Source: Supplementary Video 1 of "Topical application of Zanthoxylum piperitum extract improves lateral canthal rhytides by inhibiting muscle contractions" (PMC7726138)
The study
The authors look for non-invasive cosmetic ingredients that act on muscle contraction, as botulinum toxin does. They set up two contraction assays, one in co-cultured cells and one in C. elegans, and use them to test candidate compounds.

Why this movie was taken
It is the control example for the cell assay; a companion movie shows cells given acetyl hexapeptide-8. By the methods, mouse C2C12 myoblasts were differentiated for 6 days, then co-cultured for 4 days with rat PC12 cells. For the assay, cells in serum-free medium received electric pulses (20 V, 20 ms, 1 Hz) for 30 min, and muscle cell contractions were counted by eye for 30 s under a Leica DM IRM microscope. The caption says only differentiated muscle cells (control); whether PC12 cells are in view, and whether pulses were on during filming, is not stated. Single panel, transmitted light, no fluorescent marker described. No clock or scale bar visible in the frames supplied; frame interval and scale not stated.

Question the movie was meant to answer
Do the untreated muscle cells move, and if so which ones, how often and how regularly?

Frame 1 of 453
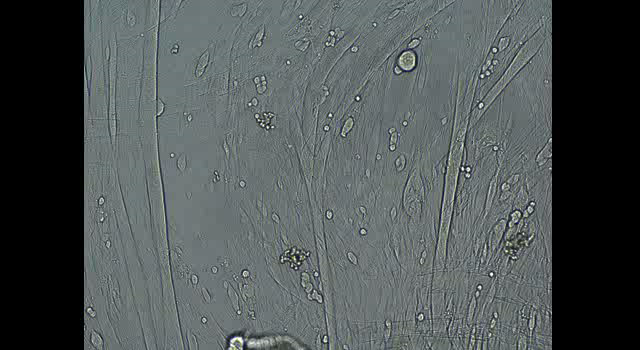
These are C2C12 muscle cells after differentiation: myoblasts have left the cell cycle and fused into myotubes, long multinucleate cells that assemble sarcomeres along their length. Several myotubes cross the field as straight, smooth-edged cylinders, and at one fork two of them meet or a single one branches. Between them lies a layer of thin, roughly aligned spindle cells, probably unfused myoblasts or slender young myotubes. The small bright spheres and granular clumps are probably detached or dying cells and debris, common in cultures this old; PC12 cells could be among the round ones, but without a marker shape cannot settle it.

In a mature myotube, membrane depolarisation acts through voltage-sensing calcium channels to open ryanodine receptors on the sarcoplasmic reticulum, and the released calcium lets myosin pull on actin; calcium reuptake then allows relaxation. Depolarisation can come from a pulse, from acetylcholine released by a neuron-like partner, or from the myotube's own spontaneous activity. The movie asks which untreated cells complete this cycle, and how regularly.

The myotubes look extended and attached, a state in which shortening would pull on their anchors and neighbours. One still frame cannot show whether any is contracting, and striations are not resolved, so sarcomere maturity remains open.

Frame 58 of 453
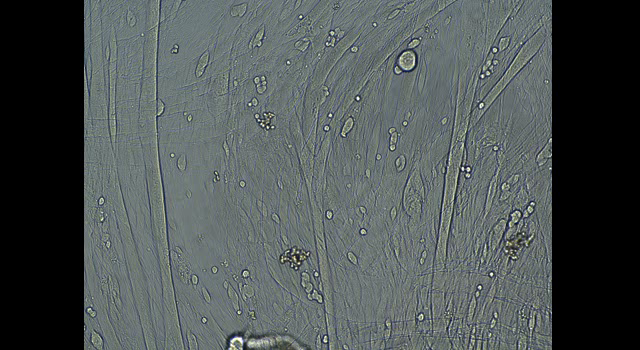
The myotubes are twitching, in small, brief and repeated contractions. The long myotube opposite the fork, the central myotube and the stem of the forked pair contract together about eleven times in this interval, roughly every five frames, and each twitch is over in two or three frames. Frames 1 and 58 both fall between these beats, which is why they look alike.

The central myotube shows true shortening: the strands feeding one end are pulled toward its middle while the granular clump and the lobed cells beside its other half are drawn the opposite way. The bowed long myotube and the forked stem shift sideways toward their hollow side, probably straightening as tension rises. The excursions are only a few per cent of the forked stem's width, and the thin layer between barely moves.

The oblique arm of the fork keeps a slower beat, about every ten or eleven frames, and the large round cell jerks about every eight. So rapid a return to rest fits calcium being released and taken up again at each beat, although calcium itself is not seen. Several rates in one field mean that a single pulse train cannot be pacing every cell one to one.

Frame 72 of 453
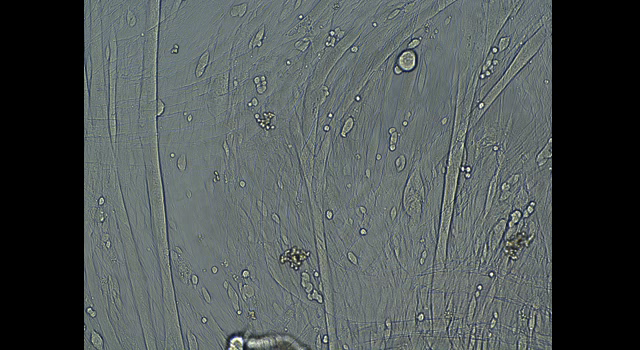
The myotubes go on beating. The long opposite myotube, the central one and the forked stem twitch together three times, near frames 61, 66 and 70, and are slack again by frame 72. The granular clump and the lobed cells beside the central myotube are tugged toward it at each twitch, so the pull does reach cells attached to it, while the flat cells between the large myotubes hardly move.

The oblique arm pulls twice and the round cell twice, each at its own moments. The large myotubes are therefore excitable and their excitation–contraction coupling works. What starts each beat is not shown: pulses, shared electrical contact between myotubes, or spontaneous firing. In another study, almost all C2C12 myotubes in the field followed 1 Hz pulses, and a few contracted with no stimulation at all (PMC3534077), so both sources are plausible here.

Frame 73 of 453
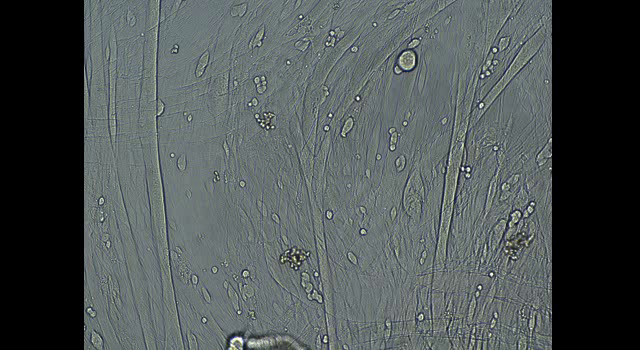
The large myotubes are between beats across this single-frame step: the long opposite one, the central one and the forked stem are slack and stay so. The large round cell, in contrast, is just starting one of its own jerks, moving while everything around it holds still. That isolation argues that it is driven from within or by a fine strand of its own and is not being dragged by a big myotube.

The fine texture of the thin layer is redrawn over the whole field by the video encoding, with no landmark moving, so it is not a contraction. One frame is shorter than a full twitch of any of these cells, and it adds nothing about what triggers them.

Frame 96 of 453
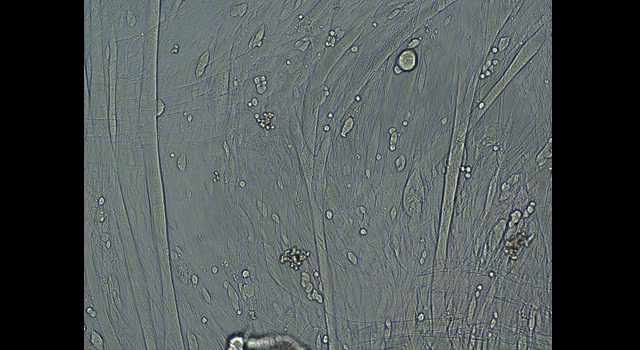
The myotubes keep beating, and the spacing of their twitches varies. The long opposite myotube, the central one and the forked stem contract together near frames 79–80, 85, 91 and 95, with a weaker movement near 74 clearest in the long one. The gaps run from four to six frames, so the rhythm is steady but not clockwork; some of the scatter comes from sampling a brief twitch so coarsely.

The oblique arm pulls twice, near 78 and 89, and the round cell four times, at 74, 81, 90 and 96. Neither falls at a fixed point in the main beat. Myotubes locked to one external pulse should keep a constant delay after it, so at least some of these cells are probably firing from their own membrane activity. The main group's shared timing could still come from pulses or from electrical contact between myotubes.

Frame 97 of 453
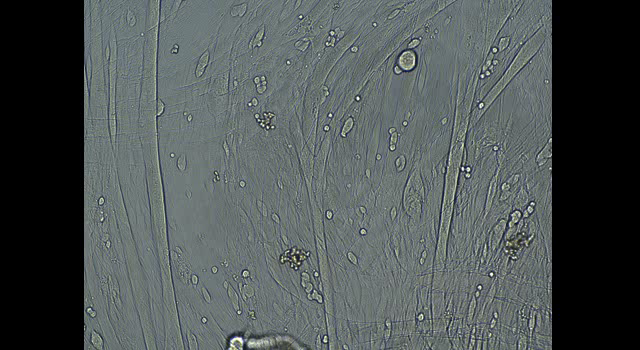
Three phases of the twitch cycle are visible at once in this single-frame step. The large myotubes have just finished a beat and settle to rest; the round cell, at the height of its own jerk in frame 96, is already falling back; and the oblique arm of the fork is beginning to draw the sphere at its base toward the upright arm.

An arm pulling while the stem beside it relaxes suggests that the two are not activated as one unit. The thin layer's texture is redrawn again, 24 frames after the last such redraw noted, but its landmarks stay put, so that change is encoding and not movement of the thin cells.

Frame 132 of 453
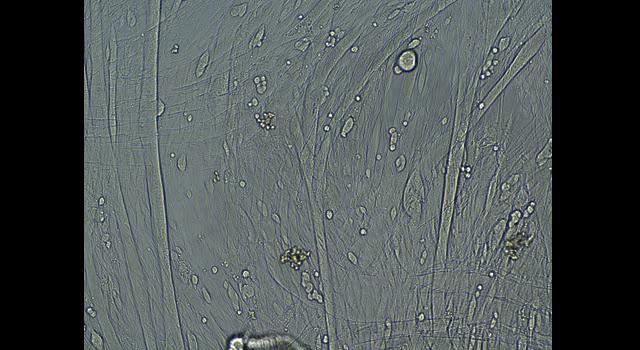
The myotubes contract about seven more times as a group, and frame 132 catches them mid-twitch. The long opposite myotube and the forked stem are bowed less and displaced toward their hollow side, and the granular clump is pulled toward the central myotube, all close to the full excursion of the preceding beats. The gaps between beats are mostly five or six frames.

The oblique arm beats about four times and the round cell four times at their own spacing. The separate large myotubes peak within a frame of each other every time, although the flat cells between them scarcely move. Simple dragging through the layer is therefore a weak explanation for their synchrony. A shared pulse would explain it, and so would electrical contact: cultured rat myotubes without pulses have been recorded firing in near synchrony, interpreted as coupling (PMC5095645).

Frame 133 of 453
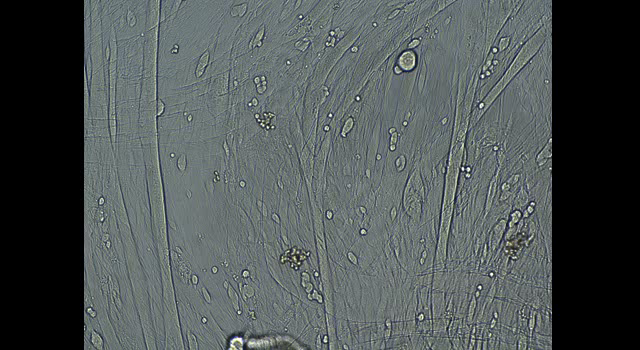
The large myotubes relax in this single-frame step. The long opposite myotube, the forked stem and the granular clump pulled by the central myotube all spring back to their resting places together, from nearly full displacement at frame 132. So quick a return fits rapid removal of calcium from the cytosol and elastic recoil of stretched anchors, although neither is seen directly.

The relaxation is shared by three separate myotubes, which again points to a common trigger for the beat just ended. The thin layer's redrawn texture is encoding, since cells within it do not move.

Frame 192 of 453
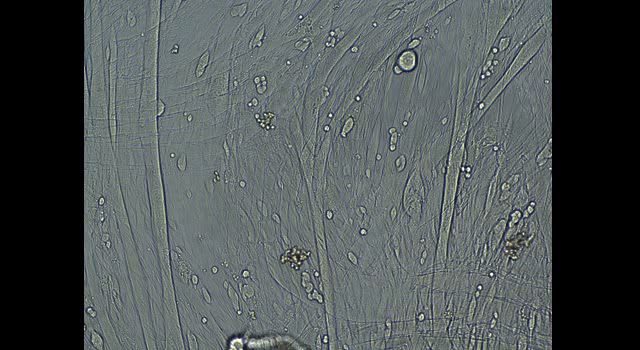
The myotubes keep a sustained rhythm: the long opposite one, the central one and the forked stem twitch together twelve times in this stretch, about every five frames, and frame 192 falls at a peak. The size of the excursions shows no steady decline, so there is no sign here of fatigue, calcium-store depletion or anchors giving way.

The oblique arm contracts six times, about every ten frames, and the round cell eight times, about every seven or eight. These ratios are close to, but not held at, simple fractions of the main rhythm, and the slower beats slide through it. A slow myotube dropping alternate pulses would stay in step, so independent spontaneous firing is the better explanation for the arm and the round cell. Whether the main group follows pulses remains open.

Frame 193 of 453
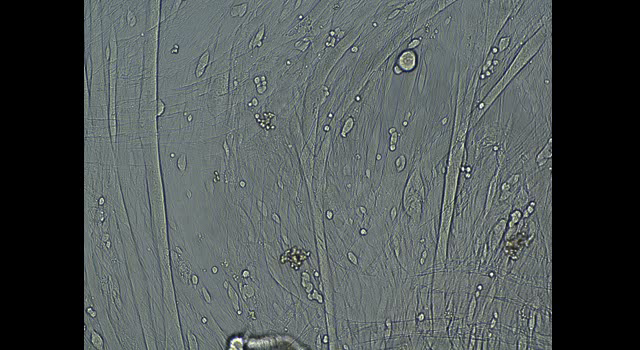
The large myotubes are relaxing in this single-frame step. The long opposite myotube has already recovered its resting course, while the forked stem and the granular clump beside the central myotube are only about halfway back. The offset is a fraction of a frame. It could be a real difference in relaxation, but line-by-line camera readout could produce the same lag, so it should not be read as a wave passing from one myotube to another.

The faint oblique bands across the central myotube keep their spacing. They look too widely spaced for its width to be sarcomere striations and may be folds or overlying cells. Its repeated twitching is better evidence than these bands that it contains working sarcomeres.

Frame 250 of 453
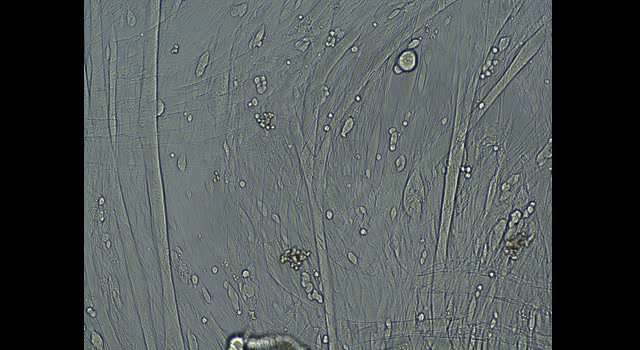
The myotubes beat on, with eleven shared twitches of the long opposite, central and forked-stem group in this stretch, four to six frames apart. Each contraction pulls the same attached cells the same way and lets them return, so the anchors are elastic and no lasting shortening builds up.

The oblique arm beats six times and the round cell seven. When the arm contracts, it draws the sphere at its base toward the upright arm; when the main group contracts, the same sphere is moved along the stem's direction instead. Two different pulls on one cell show that the arm and the stem work as separate contractile units, even though they touch. The flat cells elsewhere hardly shift, so force stays mostly within each myotube and the cells stuck to it.

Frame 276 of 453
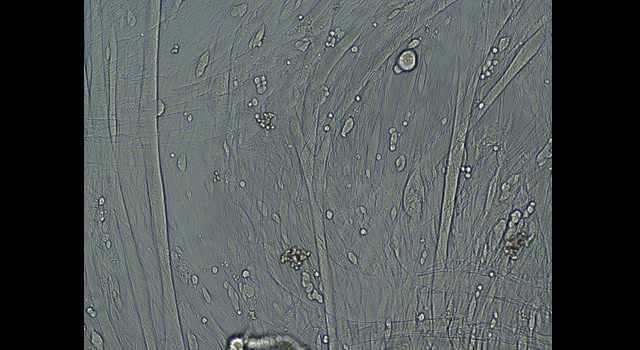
The myotubes twitch five or six more times together, the last near frame 276, where they are caught contracted. One beat, near frame 262–263, is faint, giving an apparent longer gap; the brief peak may have fallen between frames. The oblique arm beats three times, closely spaced at first, and the round cell four times.

The large granular teardrop-shaped cell between the central myotube and the fork does not follow the main beat, although myotubes on both sides are pulling. It is probably flattened and well attached to the dish, and so isolated from their tension. Its stillness therefore marks which cells are mechanically linked to the contracting myotubes and does not mean that those myotubes are quiet.

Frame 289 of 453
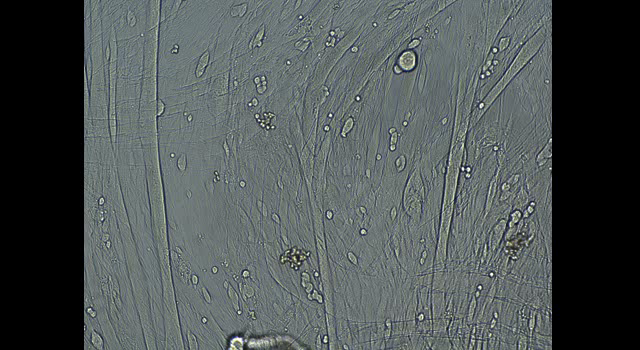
The large myotubes relax from the contraction of frame 276, twitch together near 281 and 286, and are slack again at 289. Two complete cycles show the shape of the beat: displacement rises within about one frame and is gone two or three frames later, leaving a short rest before the next. The twitches do not fuse into a held contraction, so relaxation keeps up with the beat.

The oblique arm and the round cell each contract once, about a frame before the later of those two beats. That near-coincidence does not recur at each beat, so it is more likely two independent rhythms crossing than one cell triggering another.

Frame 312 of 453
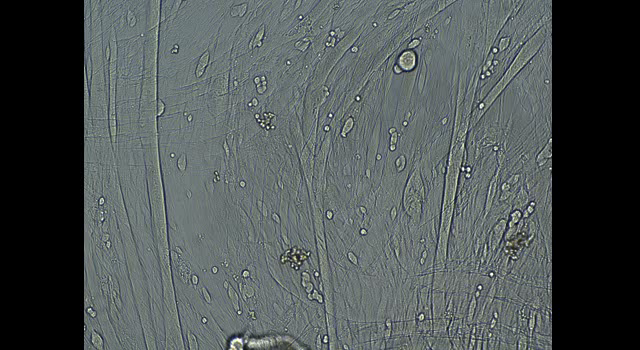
The myotubes contract together five times, near frames 290, 295, 300, 306 and 311, and at frame 312 they are still partly contracted. The spacing of five to six frames is among the most even so far. The oblique arm pulls twice and the round cell three times.

The thin strands crossing near the lower end of the forked pair barely move while that myotube shifts beside them. They are therefore probably a separate layer of cells or matrix, not firmly tied to it, and not bands that brace it against shortening. The force of a twitch reaches the spheres and clumps stuck to the myotubes far more than the crossing layer.

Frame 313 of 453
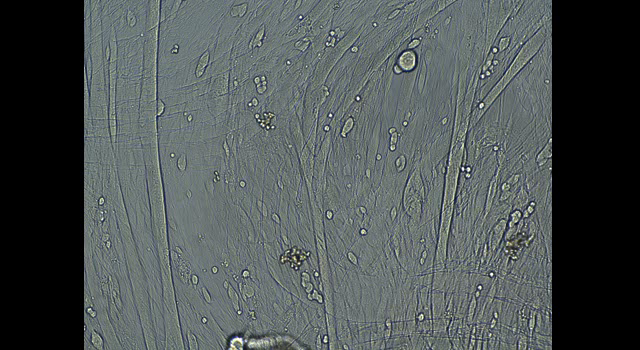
The large myotubes finish relaxing in this single-frame step. The long opposite myotube returns to its resting course and carries back the domed cell stuck to its flank, and the forked stem and the granular clump beside the central myotube return with it. The sphere at the base of the oblique arm, which the main contraction had displaced, is partway back too.

This complete return shows elastic recoil after a brief twitch and not a lasting shape change. The redrawn texture of the thin layer is encoding and carries no movement of its cells.

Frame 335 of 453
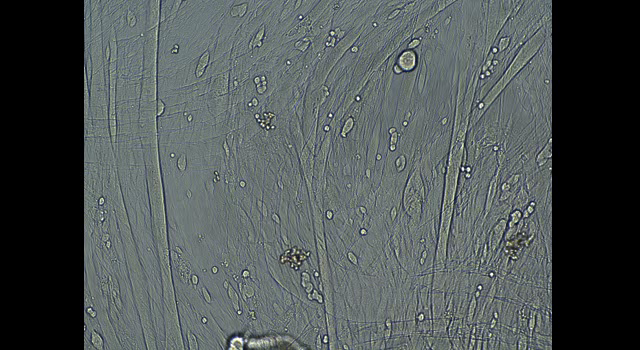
The fork shows two rhythms side by side. Its stem twitches four times with the long opposite and central myotubes, near frames 316, 321, 326 and 332, while its oblique arm contracts three times, near 315, 325 and 335. At frame 335 the stem is at rest and the arm is at full pull, with the sphere at its base drawn toward the upright arm.

If the arm were a branch of the stem with continuous membrane, one action potential should normally excite both, unless conduction fails at the junction. Two overlapping or touching myotubes, mechanically joined but not beating together, are therefore the likelier reading. The round cell beats three times at its own pace.

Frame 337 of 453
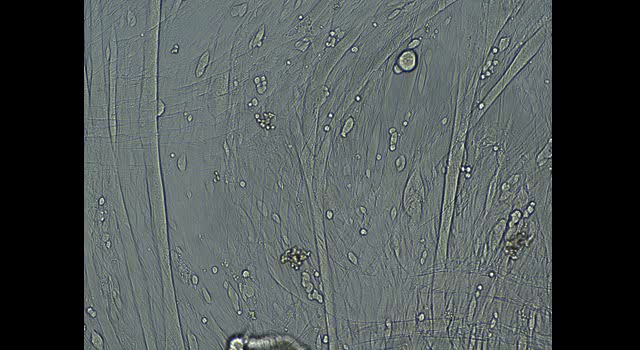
The large myotubes contract in this two-frame step, going from rest at frame 335 to a full twitch at 337. The long opposite myotube and the forked stem shift toward their hollow side, and the granular clump and lobed chain are pulled toward the central myotube. The central myotube's oblique bands move little by comparison.

The oblique arm does the reverse: it lets go, and the sphere at its base returns as the stem begins to pull. Opposite phases in adjoining myotubes rule out a tremor of the dish or the camera, which would move neighbours alike, and support separate excitation of arm and stem. Most of this rise takes a single frame, as expected of a twitch and not of slow tension.

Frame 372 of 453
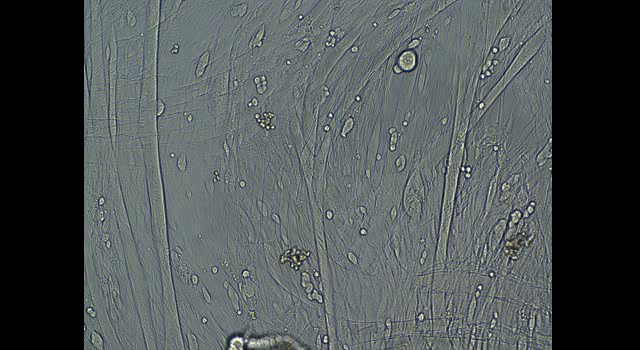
The myotubes relax from the twitch at 337 and contract together six more times, near 342, 348, 353, 359, 364 and 369, before resting at 372. The gaps alternate between five and six frames, which is what a regular beat of just over five frames looks like when sampled frame by frame. The main rhythm is thus close to periodic.

The oblique arm contracts three times, about every ten or eleven frames, and the round cell four times, about every eight. All of these rates are slightly slow in this stretch, so the cells may share a gentle change in conditions, or the frame interval may vary. The regularity of the main group would suit pacing, but a spontaneously firing, coupled group could be as regular.

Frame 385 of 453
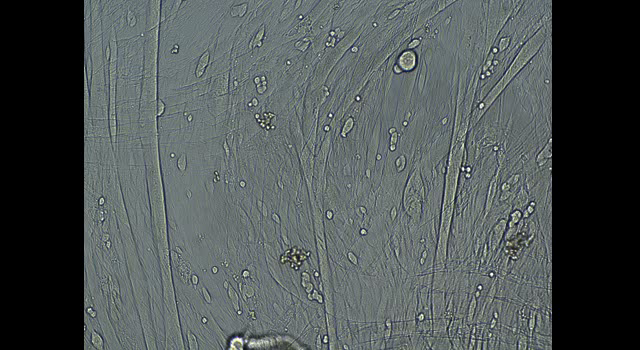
The large myotubes twitch together near frames 375 and 380 and are starting again at 385, led by the long opposite one. The oblique arm contracts once and the round cell twice, at other moments. The granular clump and lobed chain beside the central myotube are tugged at each shared beat, while its oblique bands move less.

The caption names only muscle cells. If PC12 cells are absent, these contractions need no acetylcholine from a neuron-like partner: pulses or the myotubes' own firing would be enough. The differing rates favour some spontaneous firing, since acetylcholine or pulses reaching the whole field would be expected to bring neighbours into step. PC12 cells cannot be excluded by shape, so this stays an inference.

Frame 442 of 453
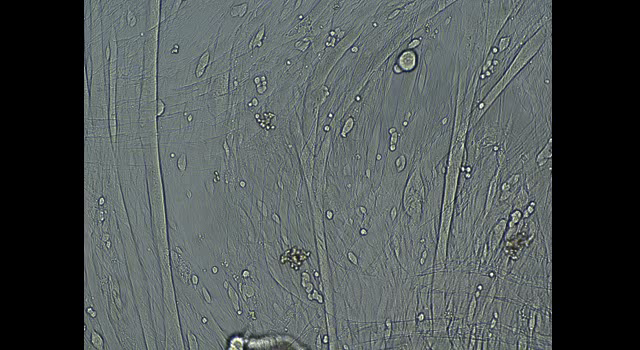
The myotubes keep beating through this long stretch, with eleven shared twitches of the long opposite, central and forked-stem group, about every five frames. The oblique arm contracts about six times and the round cell seven. Frame 442 falls between beats for the main group, so it resembles other resting frames.

The twitches are no smaller than early in the movie, so the cells show no visible fatigue. The field therefore offers a clear baseline of contraction on which an inhibitor could act, but a count depends on which cell is watched: the main group beats almost twice as often as the oblique arm. The excursions are also so small that many would be hard to count by eye, which could add error to such an assay.

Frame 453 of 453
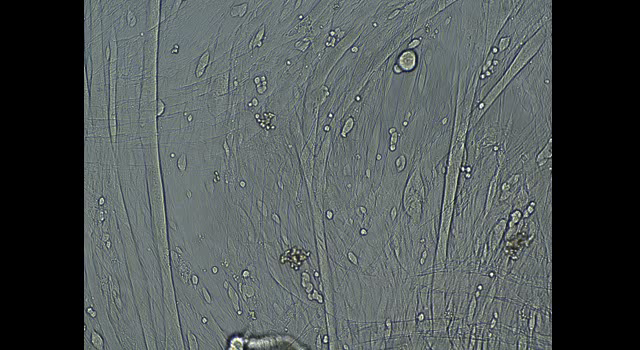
The myotubes are still beating as the movie ends. The long opposite, central and forked-stem group twitches at about frames 445 and 450, the oblique arm once and the round cell once, near 448, and the main group is slack at the last frame.

Over the whole movie the main group contracts about 87 times, one twitch every 5.2 frames on average; the oblique arm about 45 times, every 10 frames; and the round cell 57 times, every 7.9 frames. Each is fairly regular, with gaps usually within a frame of its mean. The untreated muscle cells do move, then, at three separate rhythms, while most flat cells do not. The frame interval is not stated, so these rates cannot be given per second or matched to the 1 Hz pulses.

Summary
C2C12 myoblasts have fused into multinucleate myotubes lying on or among thin aligned cells, and several of these myotubes contract rhythmically from beginning to end. The long opposite myotube, the central one and the stem of the forked pair twitch together about 87 times in 453 frames. The oblique arm of the fork contracts about 45 times and the large round cell 57 times, each on its own schedule. A main-group twitch is over in two or three frames and moves the cells by only a few per cent of the forked stem's width, so resting frames look alike. The central myotube shortens, drawing cells from both of its halves toward its middle; the bowed myotubes shift toward their hollow side, probably by straightening. Attached spheres and clumps are tugged, while the flat layer between stays nearly still. Each twitch presumably reflects calcium release and reuptake, but calcium is not seen. There is no visible fatigue.

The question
The movie answers most of it. The untreated cells do move. The main group beats every 5.2 frames on average, mostly at gaps of four to six frames; the oblique arm every 10.0, mostly nine to eleven; the round cell every 7.9, mostly seven to nine. All three are fairly regular, and the slower two slide through the main beat instead of keeping step with it. Frames 335 to 337 show this best: the main group goes from rest to full twitch while the oblique arm lets go. Movement in opposite directions, and still cells in between, exclude camera shake, and the 12-frame encoder refresh matches none of these rhythms. Rates per second are unknown. If the main group followed 1 Hz pulses, the movie would last about 87 s; at 25–30 frames per second the group would beat about five or six times a second. One pulse train cannot pace all three rhythms one to one, so at least some firing is probably spontaneous. In the companion movie of treated cells, myotubes also twitch, mainly every 10 or 11 frames, but one field each is no test of the peptide.

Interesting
1. Separate large myotubes peak within a frame of one another on nearly every beat. Pulses could do this, and so could electrical coupling, as proposed for near-synchronous firing of cultured rat myotubes (PMC5095645). Confidence in the synchrony is high, in its cause low. Calcium imaging with pulses switched off, then with a gap-junction blocker, would separate them.

2. The stem and the oblique arm of the fork beat at different rates and pull the sphere between them in different directions. They are probably two touching myotubes, though one branched cell with failed conduction at the junction is possible. Confidence is moderate. Dye transfer between the arms with membrane and nuclear staining would test it.

3. The large round cell jerks alone while its neighbours stay still. It could be a rounded contractile muscle cell, or a cell tugged by a fine hidden myotube. Confidence in its separate rhythm is high, in its identity low. Staining for sarcomeric myosin and a PC12 marker, with calcium imaging of that cell, would show which.

